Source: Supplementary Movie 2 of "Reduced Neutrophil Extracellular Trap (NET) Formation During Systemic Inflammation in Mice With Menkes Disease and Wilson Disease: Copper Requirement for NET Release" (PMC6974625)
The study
The authors use intravital microscopy of the liver in anaesthetised mice to ask whether disturbed copper handling affects NET release during systemic inflammation. They compare mice with mutations in the copper-transporting ATPases ATP7A (Menkes disease model) or ATP7B (Wilson disease model) with their controls.

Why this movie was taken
It shows the Wilson model, toxic milk mice (tx-J, Atp7b mutant), and C3HeB/FeJ controls (ctr-tx), 24 h after LPS injection (1 mg/kg, i.p.). Spinning-disk confocal imaging of the living liver. Blue: neutrophils (anti-Ly6G). Violet: neutrophil elastase, a NET component. Bright green: Kupffer cells (anti-F4/80). Red: platelets (anti-CD49b). Dim green: hepatocyte autofluorescence; sinusoids appear as dark spaces between hepatocytes. The file opens with a title card naming both groups; the order of the clips is not stated, and the last frame carries no genotype label. Frame interval not stated. Scale bar 50 µm.

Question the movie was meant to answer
In the inflamed liver, do neutrophils, elastase deposits, Kupffer cells, platelets and the tissue itself look the same or different in tx-J and control mice?

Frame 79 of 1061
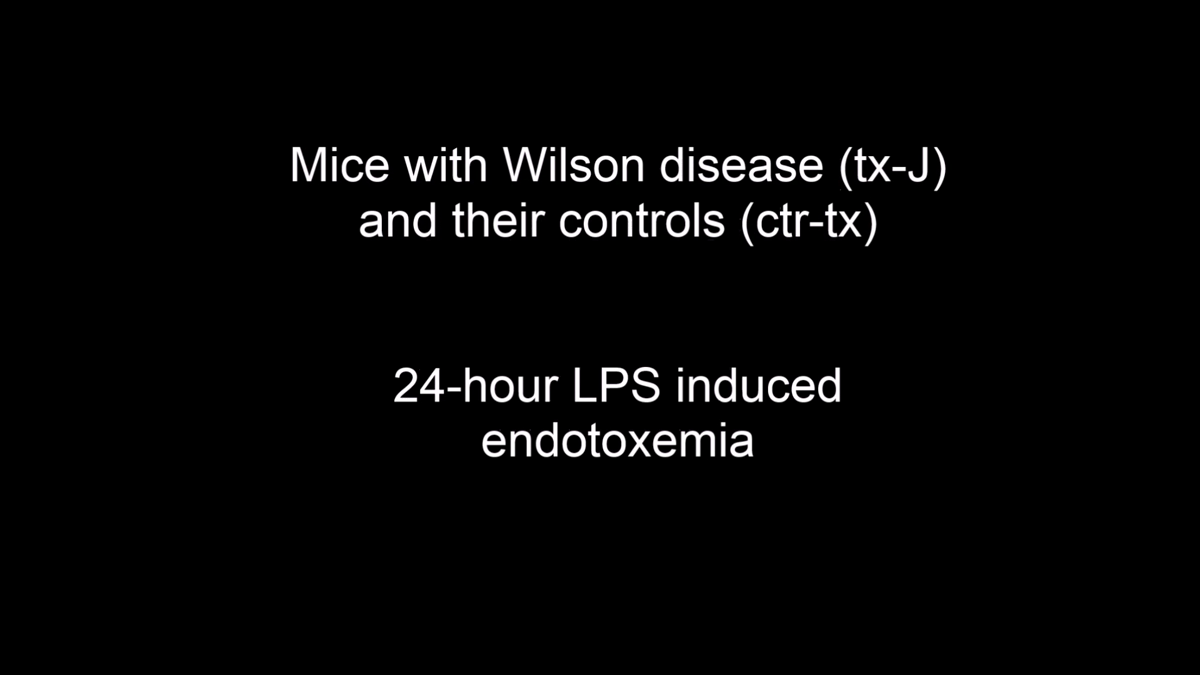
The liver filters gut-derived blood through sinusoids, narrow leaky capillaries running between plates of hepatocytes. Kupffer cells sit on the sinusoid walls and capture microbes and their products. From other work, LPS sensed through TLR4 activates Kupffer cells and endothelium, neutrophils lodge in the sinusoids partly by CD44 binding hyaluronan, and platelets that adhere to them can promote NET release. A NET is expelled chromatin carrying granule proteins such as elastase, which traps microbes but can also injure endothelium and hepatocytes. Elastase staining outside Ly6G-positive cells would therefore suggest NETs, though without a DNA label it could also mark degranulation or dead neutrophils.

ATP7B normally loads copper onto ceruloplasmin and exports the excess into bile. In tx-J mice this fails and hepatocytes accumulate copper, which can cause oxidative stress. The extra copper could plausibly push neutrophils toward NETs or impair them, and chronic liver damage could independently alter Kupffer cells and sinusoids, so the comparison with ctr-tx matters.

No tissue is shown yet: the title card only names both groups and 24 h of LPS endotoxemia. The livers should thus be in established inflammation rather than the first wave of recruitment, but the state of their cells remains to be seen.

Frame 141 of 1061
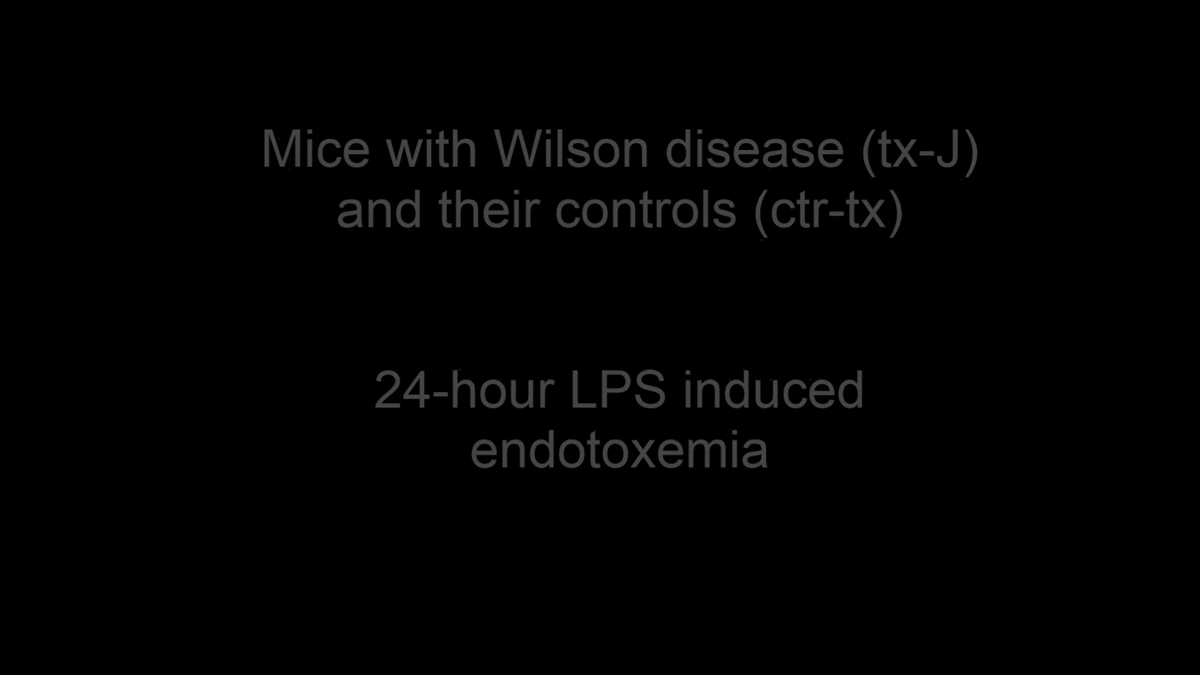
The livers have still not come into view: only the title card fades, so this interval says nothing about neutrophils, elastase, Kupffer cells, platelets or hepatocytes in either group.

The 24 h time point does affect how the coming tissue should be read. A single LPS dose triggers its cytokine surge within hours, so the cells seen at 24 h reflect the accumulated balance of neutrophil arrival, NET release, and clearance by DNases and macrophages. In other work, elastase can stay bound to sinusoid walls after the NET's DNA is degraded. A difference in elastase between tx-J and ctr-tx livers could therefore come from altered release, altered clearance, or simply different neutrophil numbers, and a single late view may not separate these.

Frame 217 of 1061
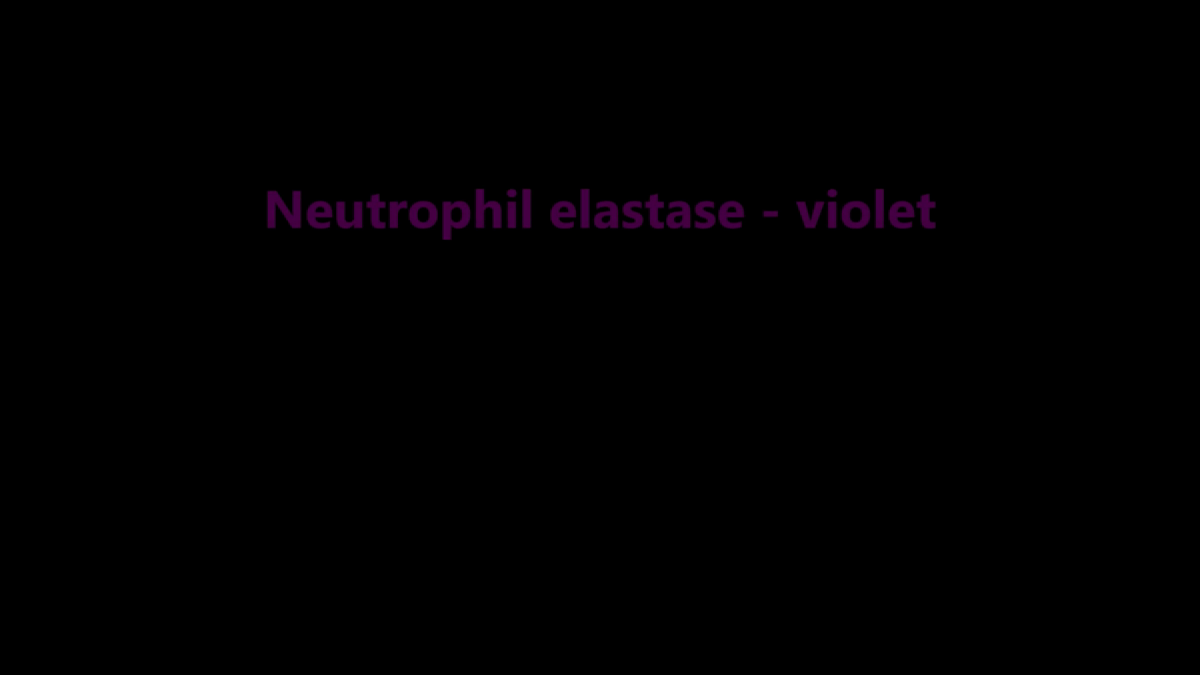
No liver cell has been shown yet: the movie has only reached its key for neutrophil elastase, so neither genotype can be judged.

Elastase will be the most direct readout of NETs here. Resting neutrophils store this serine protease in azurophilic granules. In other work it can move to the nucleus during NET formation and clip histones, helping chromatin to loosen before it leaves the cell with elastase attached. If the antibody was injected into the living mouse, as is usual in intravital work, it should barely enter intact neutrophils, so the signal would mostly report elastase that is exposed on cell surfaces, released, or leaking from dying cells. Deposits that stay along sinusoid walls while blood flows past would fit anchored NETs better than freely secreted enzyme, which plasma inhibitors such as alpha-1 antitrypsin would bind and the flow would carry off.

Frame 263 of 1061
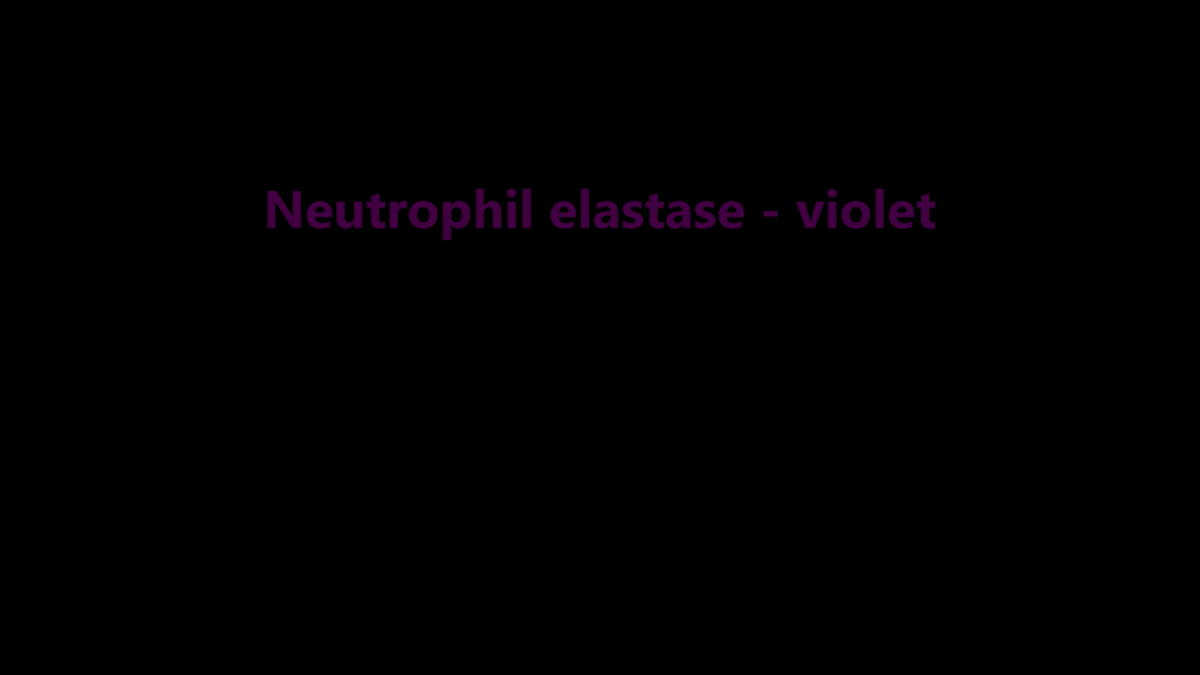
Neither liver has been shown yet. Only the elastase caption brightens and fades, so this interval says nothing about NET release in tx-J or ctr-tx mice.

Two markers still to come need care. CD49b, the integrin alpha-2 chain, is on platelets but also on NK cells, which are plentiful in mouse liver sinusoids. Specks of 1–2 µm, or clumps of them on neutrophils or Kupffer cells, would fit platelets, while a rounded, crawling cell several micrometres across could be an NK cell. F4/80 labels Kupffer cells strongly, but monocyte-derived macrophages also gain it as they mature. In a liver chronically damaged by copper, such recruits could probably add to or replace resident Kupffer cells, so a change in number or shape would not by itself show which population had changed.

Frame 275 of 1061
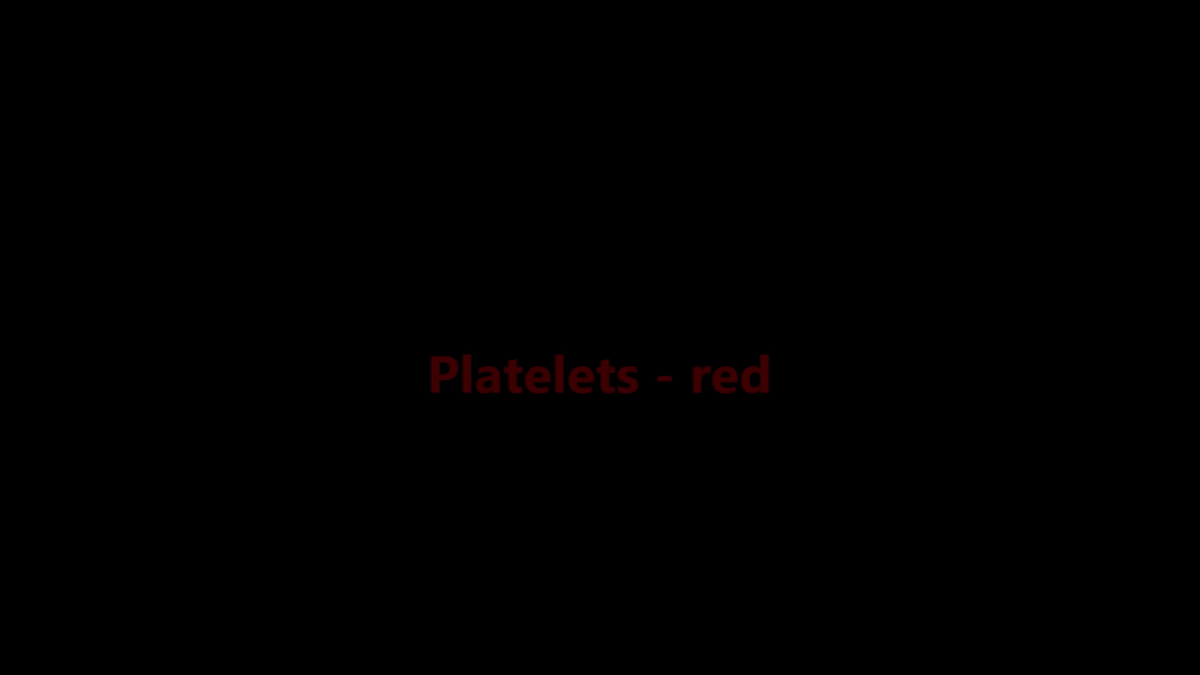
No liver tissue has appeared yet: the key has only moved on to platelets, so neither genotype's response to LPS can be judged.

Platelets could act both before and after NET release. In other work, platelets activated during endotoxemia bind neutrophils through P-selectin and PSGL-1 and push them toward releasing NETs, while the histones and DNA of the NETs activate more platelets and promote thrombin formation. Platelets lying beside elastase in a late view would therefore show that the two are associated, but not which came first.

The tx-J liver could also alter platelet supply. Hepatocytes make most thrombopoietin, and advanced Wilson disease can lower platelet counts through liver failure or an enlarged spleen. Fewer platelets in tx-J sinusoids could thus probably reflect a low circulating count rather than weaker adhesion, whereas stationary clumps would point to local capture.

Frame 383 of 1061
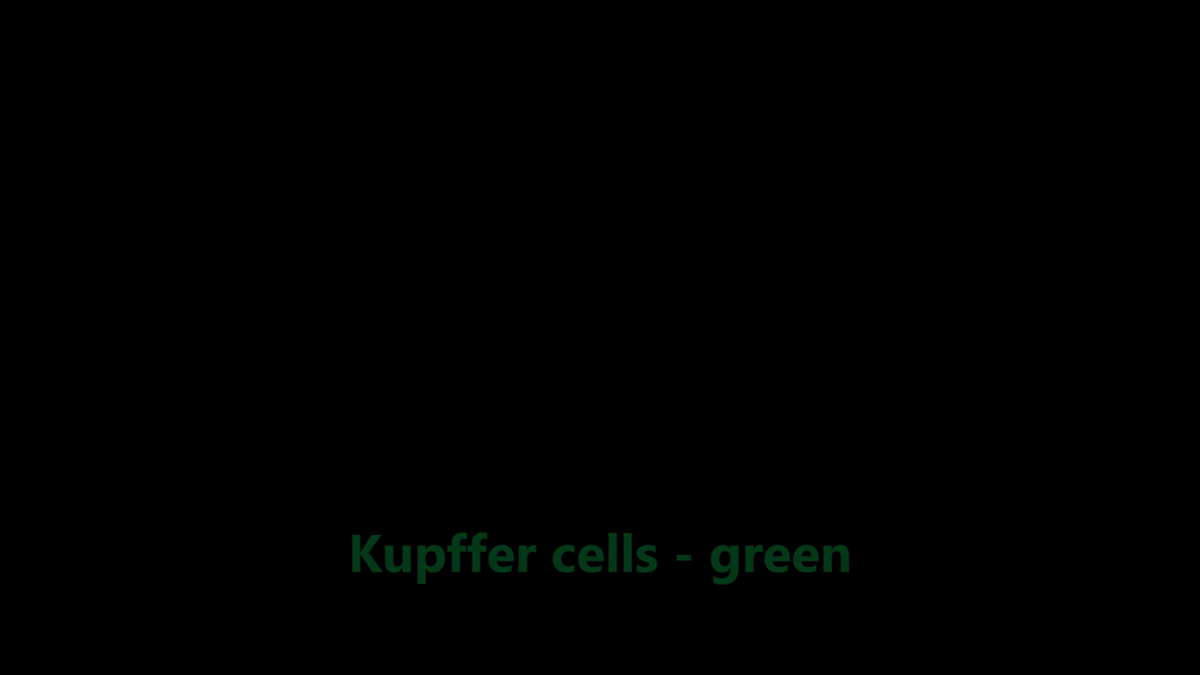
No liver tissue has been shown yet. The key has passed from platelets to Kupffer cells, so nothing can be said about how either genotype responded to LPS.

Kupffer cells could both promote and limit neutrophil injury. Once activated by LPS, they release TNF and chemokines that help hold neutrophils in the sinusoids. In other work, macrophages also engulf dying neutrophils and take up NET remnants. Elastase overlapping an F4/80-positive cell could therefore be material being cleared, or a NET simply lying against that cell, and only watching it move or persist might separate the two.

F4/80 shares its channel with hepatocyte autofluorescence, which matters in the tx-J liver: copper-loaded, stressed hepatocytes probably accumulate lipofuscin, whose bright granules could pass for Kupffer cells. A branched cell lining a sinusoid would fit a Kupffer cell better than granules clustered inside a hepatocyte plate.

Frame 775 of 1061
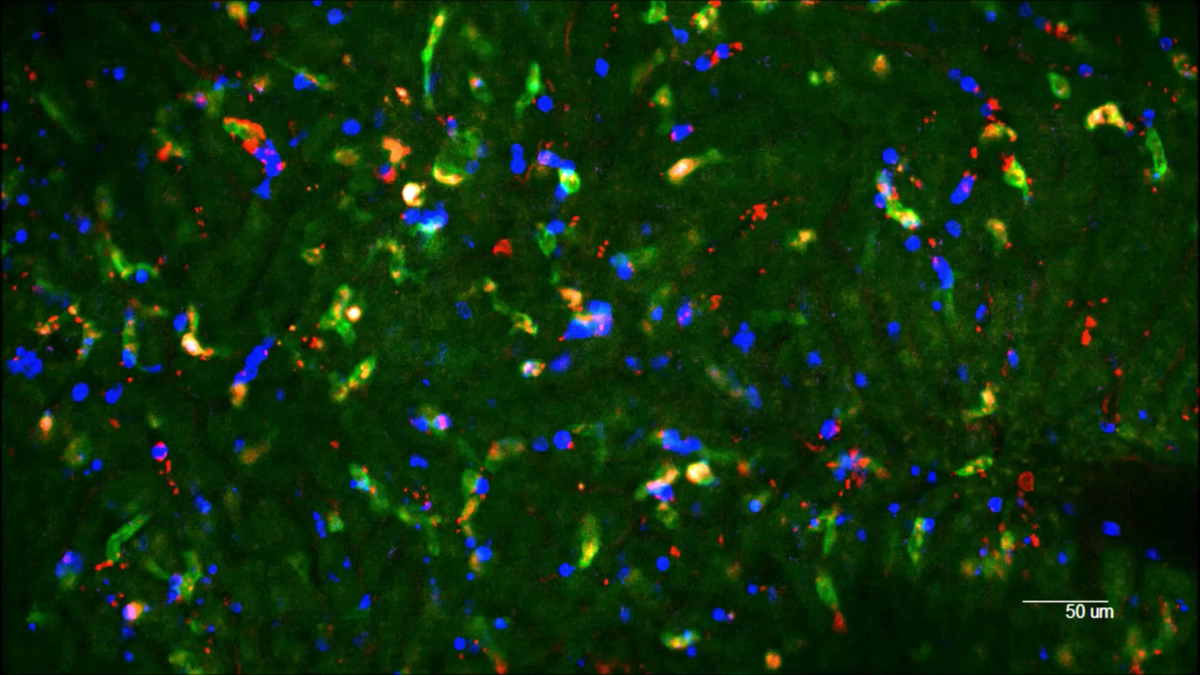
The control liver is answering LPS with few neutrophils but visible elastase traces. In the clip titled ctr-tx, bright hepatocyte plates run beside clear dark sinusoids. Platelets pass as short streaks or rest on Kupffer cells, many of which are slender and branched. Between roughly 25 and 45 Ly6G-positive bodies lie in the 0.27 mm² field. Fine specks and short threads of elastase, mostly under 10 µm, line sinusoids away from these neutrophils and stay in place throughout. That fits anchored NET remnants, although no DNA label confirms it.

The Wilson liver, titled tx-J, now holds about five times the neutrophil area of the control clip, with cells single or in clumps. About a third touch Kupffer cells, many dotted with platelets, while total CD49b area is similar to control. A few CD49b-outlined cells nearly neutrophil-sized could be NK cells. Hepatocyte plates and sinusoids are poorly outlined although platelets look nearly as sharp, which suggests altered tissue, as tx-J livers develop fibrosis and cirrhosis in other work (PMC7925478). Several compact Kupffer cells also carry Ly6G- or elastase-channel signal, rare in the control clip; they may have engulfed neutrophil debris or hold autofluorescent pigment.

Elastase here is mainly in patches on neutrophils, where platelet overlap could mimic it, with few traces between cells. Abundant neutrophils therefore do not come with abundant NET-like deposits.

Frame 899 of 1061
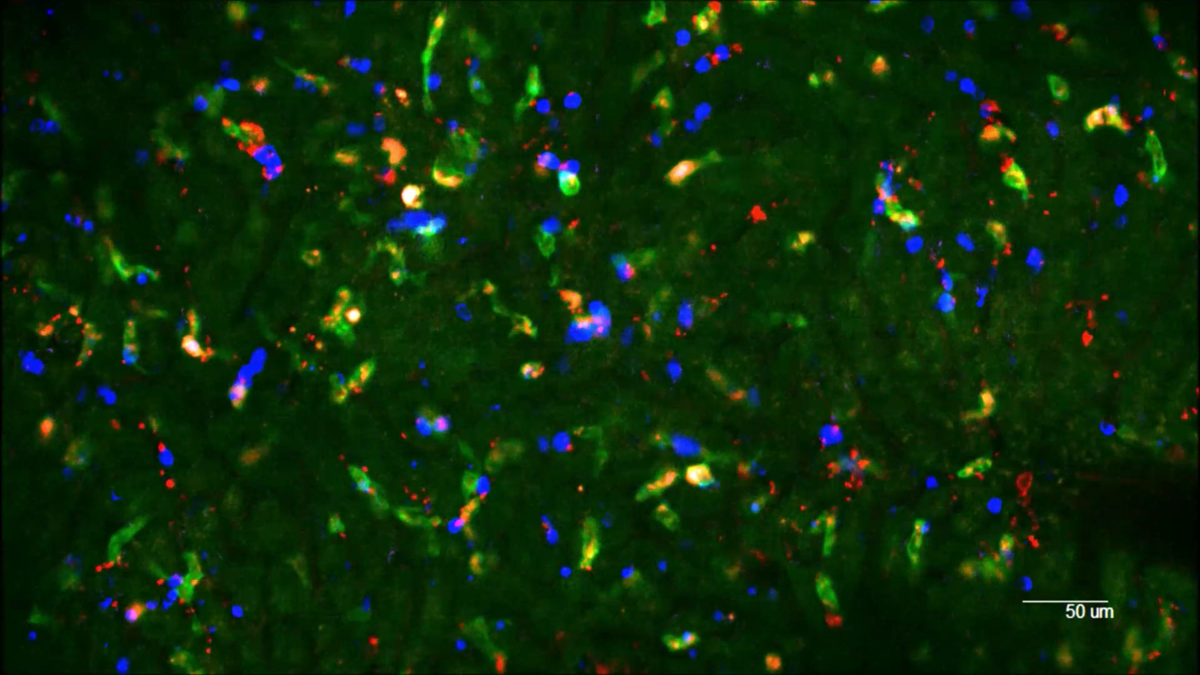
The tx-J liver holds its neutrophils unevenly: some are retained while others move on. Kupffer cells stay fixed, and several neutrophil clumps beside them persist. A little over half of the neutrophils touching Kupffer cells are still found at every sampled time, against about a third of the others, which fits local adhesion. Many lone neutrophils shift, or dim and disappear, so Ly6G area falls by more than a quarter while F4/80 area drops only about a tenth. They probably crawled or were carried along sinusoids, though leaving the thin optical plane or some loss of label could contribute.

Platelets are also partly held. One small CD49b-positive group draws into a compact clump and stays, suggesting local aggregation. In a platelet-ringed neutrophil group, the brighter neutrophil at its edge fades from view, probably by moving off, while the paler central one stays among its platelets. The large CD49b-outlined cell near the dark vessel stretches somewhat but keeps its place, with platelet-sized specks at one end. It could be a retained NK cell, but it does not visibly crawl.

Small violet-pink patches persist on or beside a few neutrophils, and a few faint extracellular elastase specks remain between cells without spreading into sinusoid-lining sheets. Neutrophils are thus turning over in this Wilson liver without obvious new NET release.

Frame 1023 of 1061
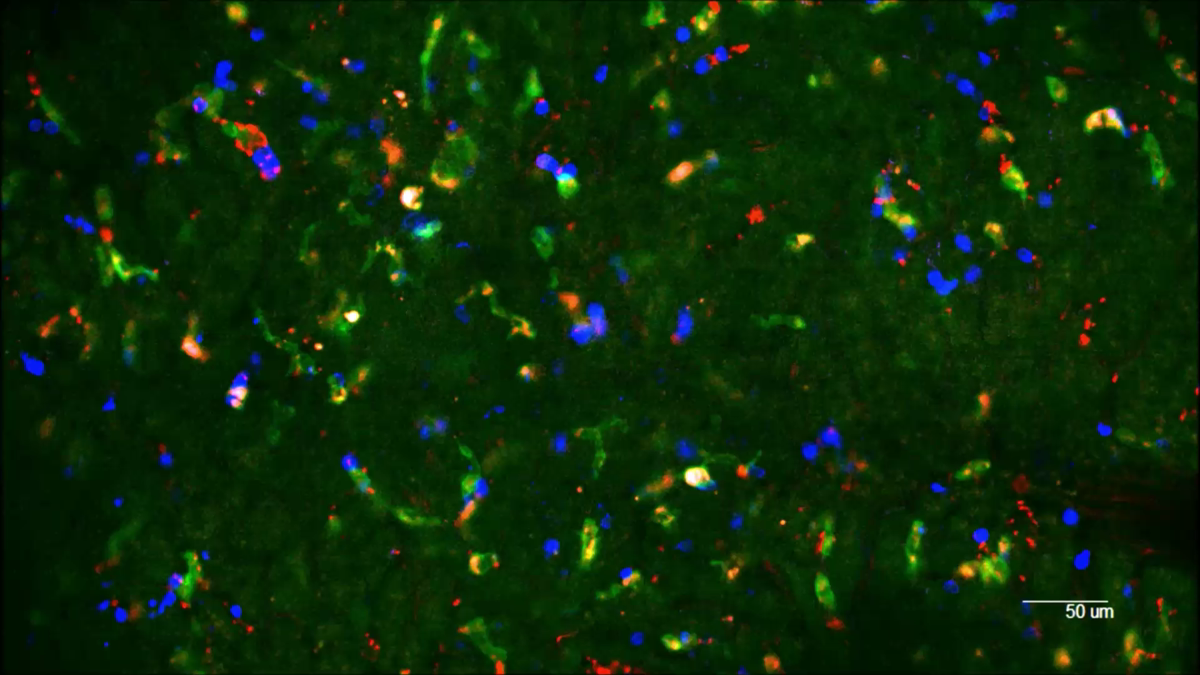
Neutrophils keep redistributing through the tx-J sinusoids while a subset stays held. The clump in the central parenchyma and the platelet-coated one beside a Kupffer cell persist, consistent with firm adhesion. Neutrophils touching Kupffer cells remain at every sampled time about twice as often as the others. Some crawl: one near the central clump stretches out and then is gone from that spot, neutrophils on the right regroup into a small cluster, and new ones appear beside the dark larger vessel. Local loss is thus partly balanced by arrival.

Much of the late fading probably reflects a shift in focal depth, because some fixed Kupffer cells dim while thin, branched ones sharpen. The platelet rosette, its central neutrophil and the large CD49b-outlined cell fade together, so their loss of signal should not be read as detachment or death.

Elastase remains mostly cell-associated: violet-pink signal fades with Ly6G on one neutrophil pair but stays bright on another. A few thin elastase specks beside the right-hand neutrophils also stay in one place through the interval, as a small anchored NET remnant would. They do not lengthen or spread along sinusoid walls. NET-like deposits therefore exist in this Wilson liver but are sparse for the number of neutrophils, with no visible release.

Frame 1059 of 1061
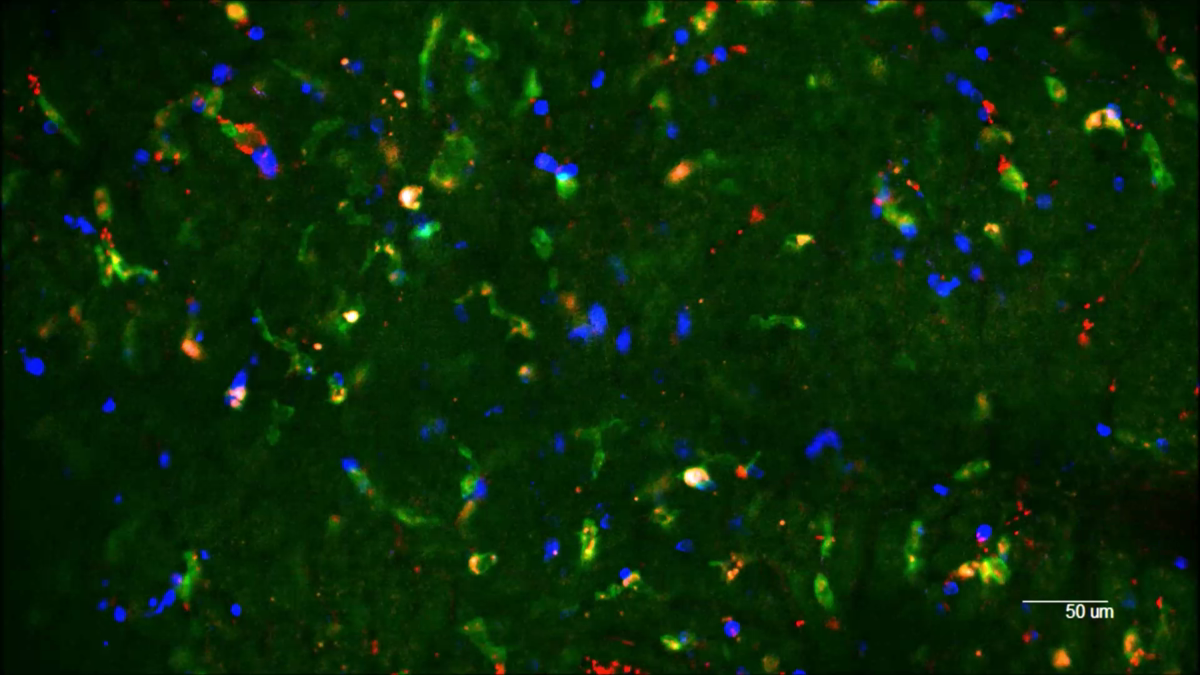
The tx-J liver keeps a stable set of held neutrophils while others stop only briefly. One neutrophil crosses the parenchyma and is gone almost at once. Another settles beside a neutrophil at a platelet-dotted Kupffer cell, stays for part of the interval, then leaves, which fits weak, reversible adhesion. At the very end a new neutrophil arrives beside the long-held central clump. Most of the neutrophils that had appeared beside the larger vessel have gone, though one lodges at a platelet-dotted Kupffer cell. Arrivals and departures nearly balance, so the number in view changes little, while several clumps on Kupffer cells persist.

Platelet signal falls at several places at once: some orange-red masses beside Kupffer cells and the isolated aggregate in the parenchyma shrink or blur, while others stay the same or become clearer. Continued drift in depth explains this mixture better than general platelet release, although local shedding is possible.

Violet-pink signal weakens on the platelet-coated neutrophil and appears on a couple of others near the larger vessel. It remains cell-sized, so it could be surface elastase or platelet overlap. The fine extracellular specks on the right dim without spreading. No sinusoid-lining NETs form, so this Wilson liver still shows many neutrophils with little elastase outside them.

